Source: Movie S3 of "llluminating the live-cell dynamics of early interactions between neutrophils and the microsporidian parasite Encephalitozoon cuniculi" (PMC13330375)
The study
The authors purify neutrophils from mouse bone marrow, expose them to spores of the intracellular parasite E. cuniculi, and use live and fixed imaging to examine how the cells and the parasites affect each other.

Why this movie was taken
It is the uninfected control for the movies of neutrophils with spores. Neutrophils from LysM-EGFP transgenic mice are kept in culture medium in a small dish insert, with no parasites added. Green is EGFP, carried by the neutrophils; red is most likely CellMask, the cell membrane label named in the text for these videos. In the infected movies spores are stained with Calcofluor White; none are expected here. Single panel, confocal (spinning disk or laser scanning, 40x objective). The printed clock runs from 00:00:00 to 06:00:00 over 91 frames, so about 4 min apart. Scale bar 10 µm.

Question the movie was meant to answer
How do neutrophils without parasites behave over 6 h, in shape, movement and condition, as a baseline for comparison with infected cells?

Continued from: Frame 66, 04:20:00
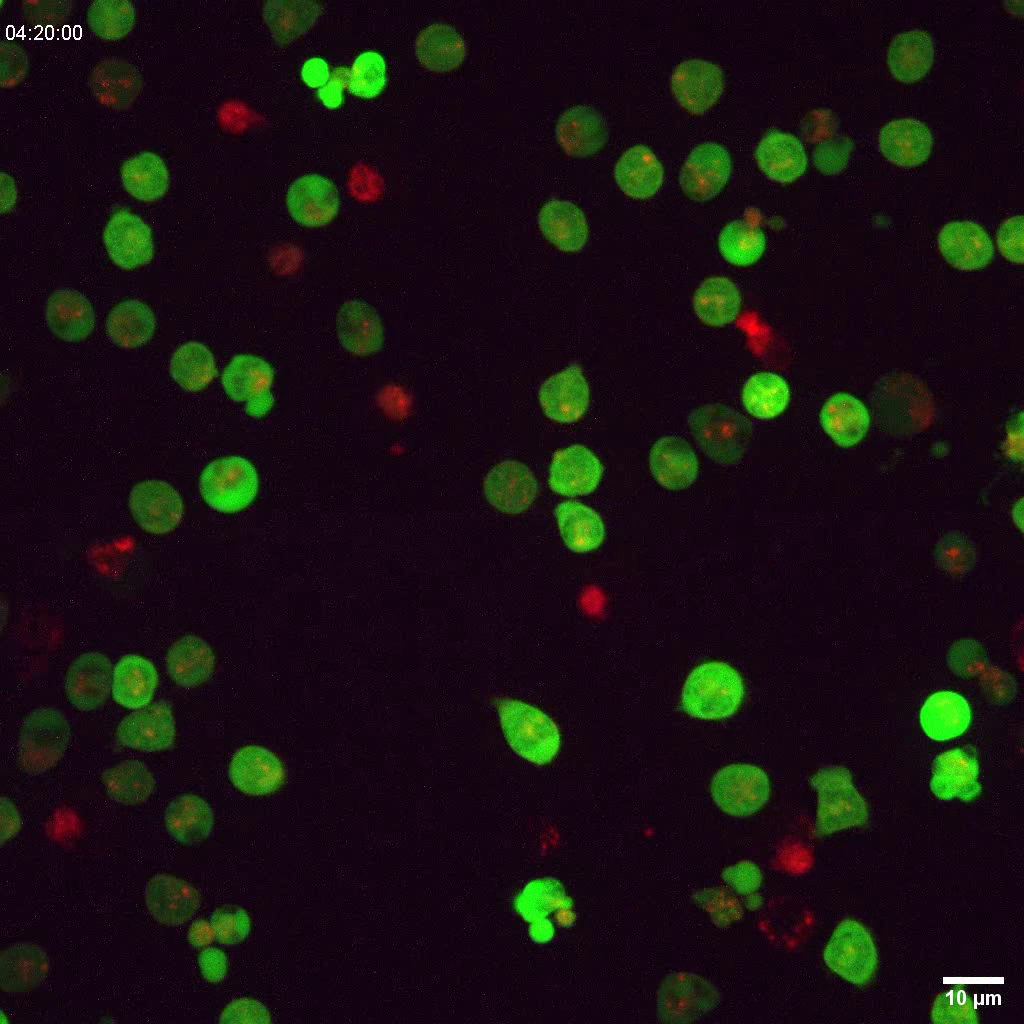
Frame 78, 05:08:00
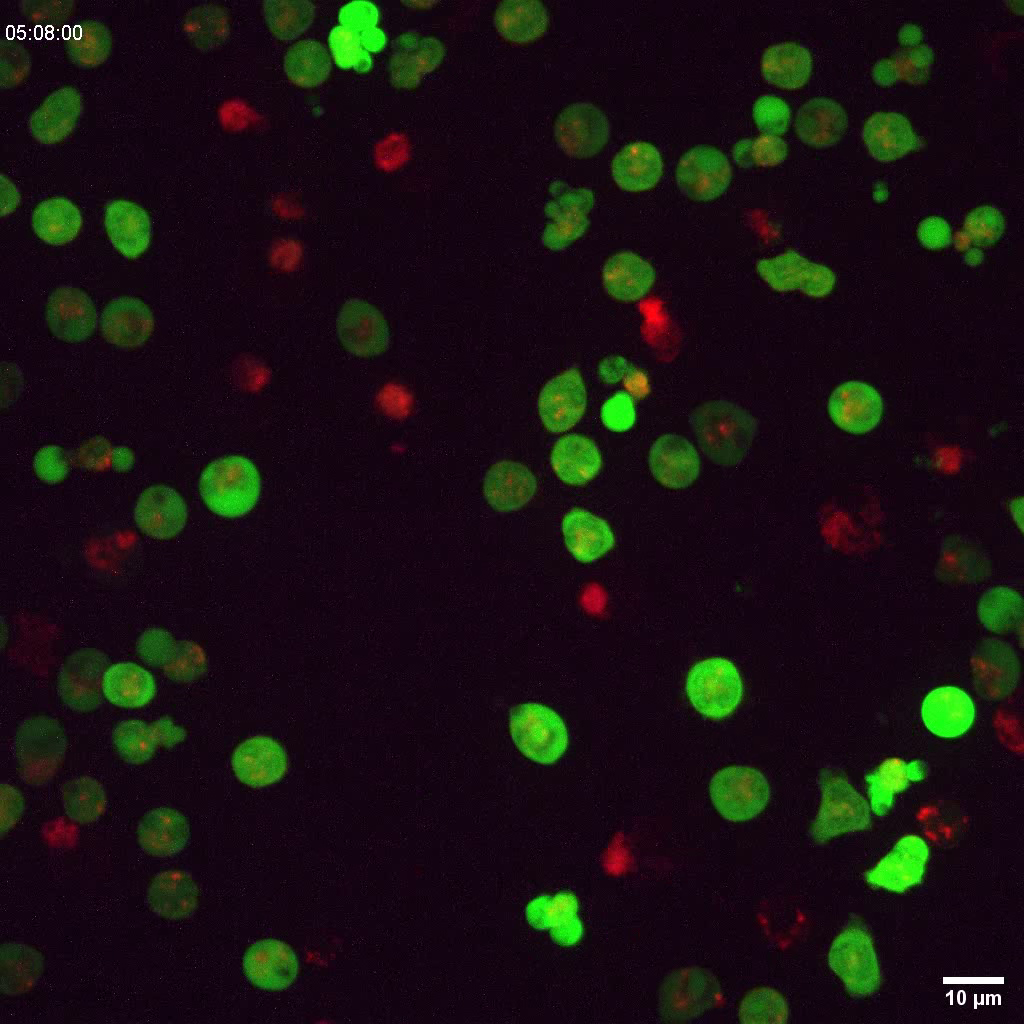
Lysis is overtaking neutrophils that had recovered from fragmentation, so a smooth outline is no guarantee of survival. The left group's former rosette, nearly smooth for about an hour, pushes out a bud at 04:20, has about half its EGFP left at 04:36 and is only a dye-labelled remnant by 04:40. The upper-left cell that reassembled by 03:52 widens from about 9.0 to 9.9 µm, necks around 04:44, then fades to a trace by 05:00. At upper right, a cell with a dye-rich bud draws it in by 04:44, is a faint EGFP balloon around its dye spots at 05:00 and little more than a remnant by 05:04. Probably each membrane became leaky, letting water in and cytosol out. The right-edge balloon loses its last EGFP by 04:36.

The mid-field neutrophil shows the opposite outcome: EGFP-filled bulbs separate from its dye-rich part by 04:24, but it is a smooth oval again from 04:52, so its membrane and cortex can still recover.

Other cells break up quickly. The bright sphere below the central ghost and another near the right edge look intact at 04:52, yet by 05:00 are dye-rich bodies beside dye-poor EGFP bulbs, still apparently sealed.

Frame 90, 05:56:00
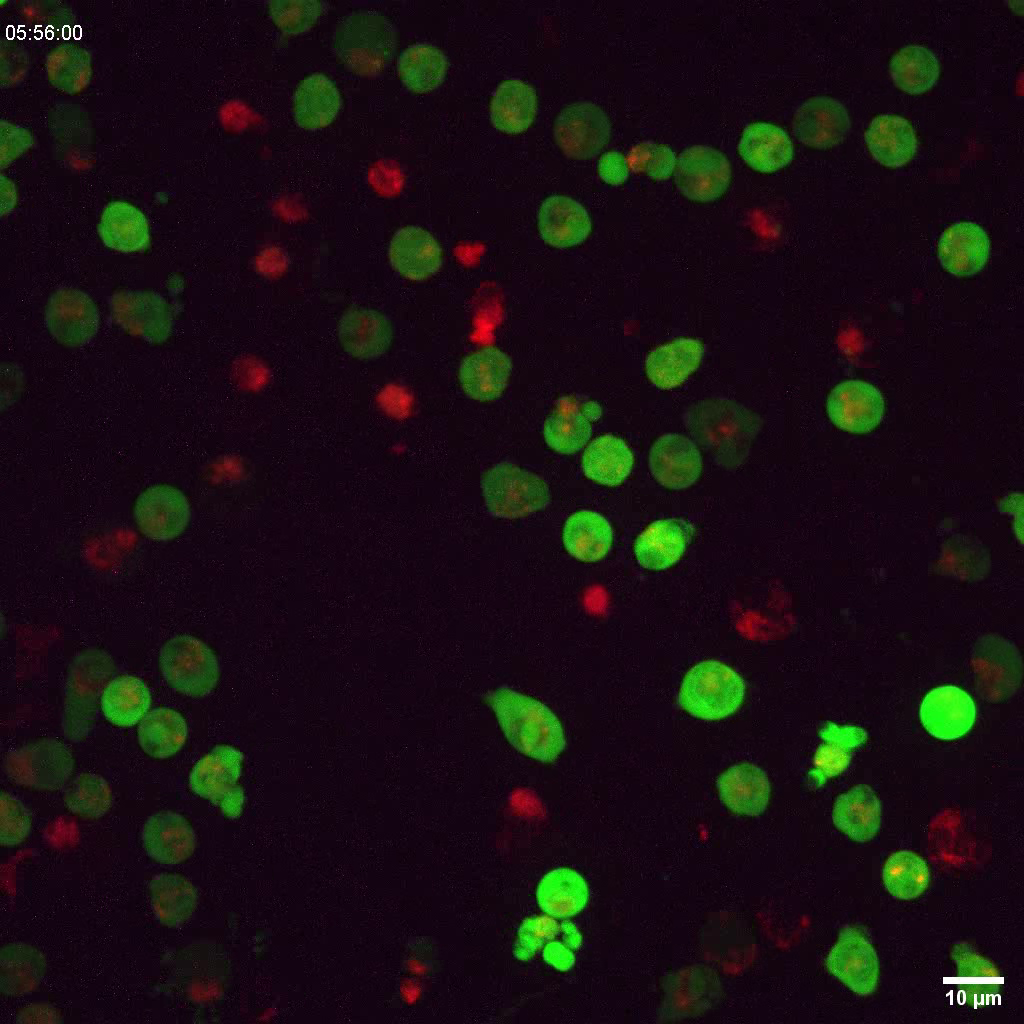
Bleb fragmentation is proving widely reversible, so a separated core and bulbs need not mean irreversible apoptosis. At lower right, an angular cell turns knobbly by 05:16 and by 05:24 is a dye-rich core with EGFP-filled bulbs; these draw in from 05:40 and it is nearly round by 05:56. A cell near the right edge and one in the central group make the same return. The bulbs were probably still joined by thin bridges.

Resealing does not secure survival. The brightest top rosette merges into one rounded body by 05:48, then is a faint balloon at 05:56. The large left-centre sphere, which had necked at 01:16, dims from 05:24 and leaves a dye-labelled remnant by 05:40, fitting progressive leakage.

Motility can end abruptly. A bright polarised cell travels about 42 µm between 05:24 and 05:32 to the bottom rosette, past stationary neighbours, with a ghost at its rear that it is probably towing. It spreads there, sprouts bulbs by 05:36 and by 05:40 is itself a core ringed by bulbs, while the rosette it met merges into a smooth sphere. The mid-field cell, by contrast, regrows a tail almost in place, so fragmentation at 04:24 did not end its ability to polarise.

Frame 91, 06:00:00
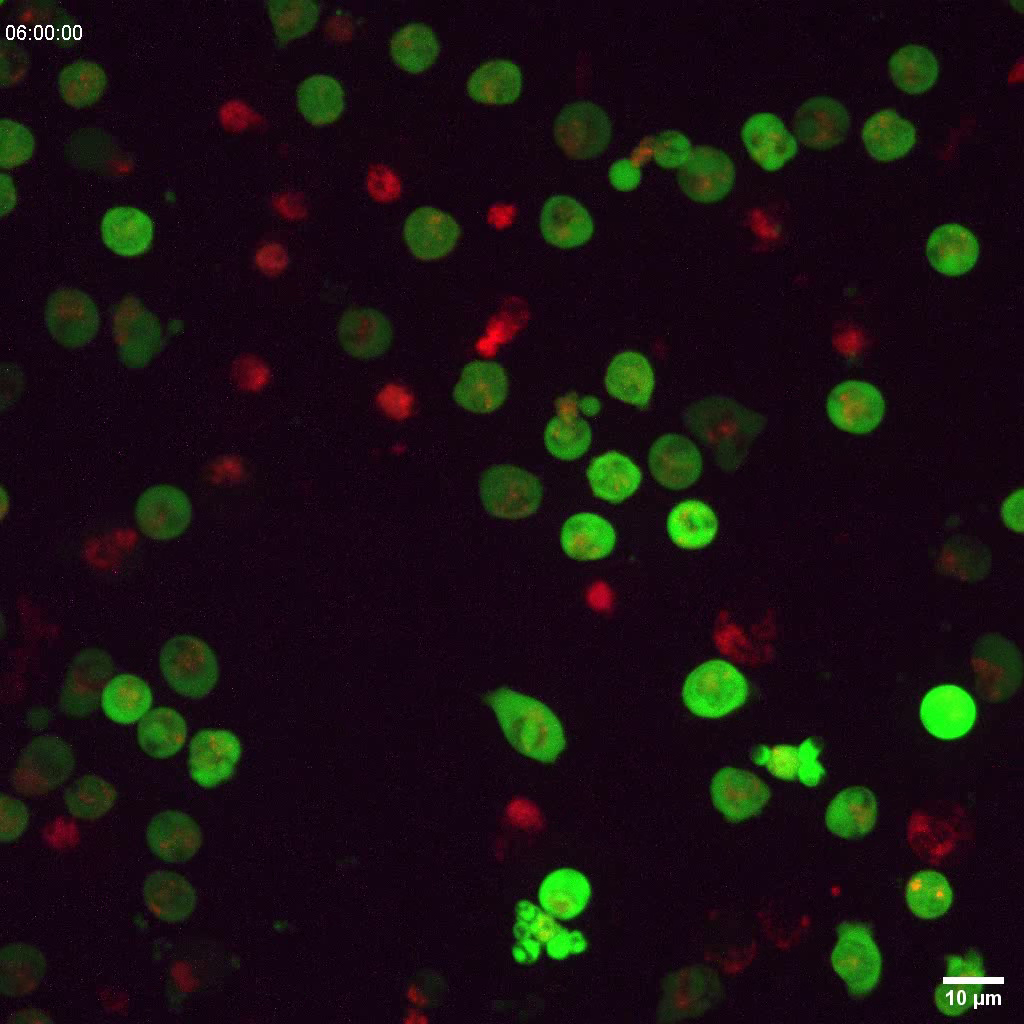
The uninfected neutrophils end the six hours still split between cortical recovery, fragmentation and loss of cytosol. The top cell that had just become a faint balloon has lost its EGFP within 4 minutes, leaving a small dye-labelled body about 5 µm away; membrane rupture probably finished the leak, though it could have detached. Recovery is equally quick: a lobed cell at lower left draws its bulbs into a compact, knobbly body, and one in the central group absorbs its bleb and becomes smooth. At the bottom, the crawler that fragmented at 05:40 instead divides into more, smaller EGFP-filled bulbs, so its membranes look sealed while blebbing advances; the former rosette touching it stays a smooth sphere.

Motility stays modest: an oval central cell shifts about 8 µm and tapers to a point, while the tailed cell below that group holds its polarity without moving. Most cells in view retain EGFP alongside many ghosts. Blebbing, lysis and brief polarity therefore occur without parasites, although carriage into and out of view prevents a survival estimate.

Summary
Mouse neutrophils change shape by balancing actin protrusion against cortical tension. They stay intact only while the plasma membrane holds cytosolic EGFP. At 00:00 most were resting spheres. By 00:08 a few protruded briefly, and from about 00:32 some polarised and crawled for minutes before rounding up or reversing. Passive carriage moved many unpolarised cells, less so later.

Blebbing was present from the start, and between 01:04 and 01:20 several cells broke into EGFP-filled bulbs around dye-rich cores. This looked like apoptosis, but bulbs were often drawn back in (left group by 03:12, upper left by 03:52), so blebbing does not mark immediate death. Contractile pressure with cortical repair is the probable mechanism.

EGFP loss was the better sign of death. One lobed cell lost it by 00:32, and losses became frequent from 02:32. Cells followed through blebbing lysed about 1.5 to 4.5 hours after first fragmenting or budding, several after their bulbs had merged or they had looked smooth. One had earlier crawled (00:32), then became a rosette (01:04) and lysed (by 02:40).

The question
The movie answers partly. Without parasites, most neutrophils begin round and intact: about 80% of EGFP-filled bodies are smooth and round at the start, about 40% at the end. A minority reshape or crawl briefly without sustained direction (00:32–01:56), and many bleb, some reversibly. EGFP-filled bodies in view fall from about 75 to about 50, while EGFP-poor, dye-labelled bodies rise from roughly nine to more than twenty. Decline in culture is part of the baseline.

Shape and condition are therefore shown well, but movement less so: carriage mixes with crawling, and 4-minute sampling misses brief steps. Cells moving over 6 µm per 4 minutes fall from about a quarter in the first 90 minutes to about a tenth after 03:30, which could mean firmer attachment, calmer medium or unattached cells leaving. Cells enter and leave, and no viability or caspase marker identifies death, so survival rates and pathways remain unknown. One field cannot establish how infected cells differ.

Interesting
1. Fragmented cells become smooth again, but with different outcomes. The mid-field cell fragments at 04:24, is smooth by 04:52 and regrows a tail by 05:32, whereas reassembled cells in the left group and at upper left lyse by 04:40 and about 05:00. This could be reversible blebbing, recovery from early apoptosis (cells can survive even executioner caspase activity, PMC5655817), or swelling that merely smooths a dying cell. I am confident of the outcomes, not the cause. Faster 3D imaging with a caspase-3 reporter and annexin V, with and without ROCK inhibition, would separate these.

2. Swelling often comes before EGFP loss. The left-centre cell widens from 8.8 to 9.5 µm with its EGFP unchanged, then empties within 4 minutes (04:00–04:04); others fade over 15 minutes or more (left-centre sphere, 05:24–05:40). Different lytic pathways or leak sizes are possible; NINJ1 drives rupture after apoptosis and pyroptosis in other cells, and glycine blocks its clustering (PMC9754625). I am moderately sure, since detachment could mimic some losses. Propidium iodide with glycine, or with NINJ1- or gasdermin-deficient cells, would test it.

3. Nearby cells show no obvious swarming or clearance around remnants, although neutrophils elsewhere can swarm to damage; one crawler only keeps a ghost at its rear (05:24–05:32). Released signals may be weak or diluted, or adhesion insufficient. I am only moderately sure, given the sampling. Laser-killing one cell on fibrinogen, with or without added LTB4, would test it.

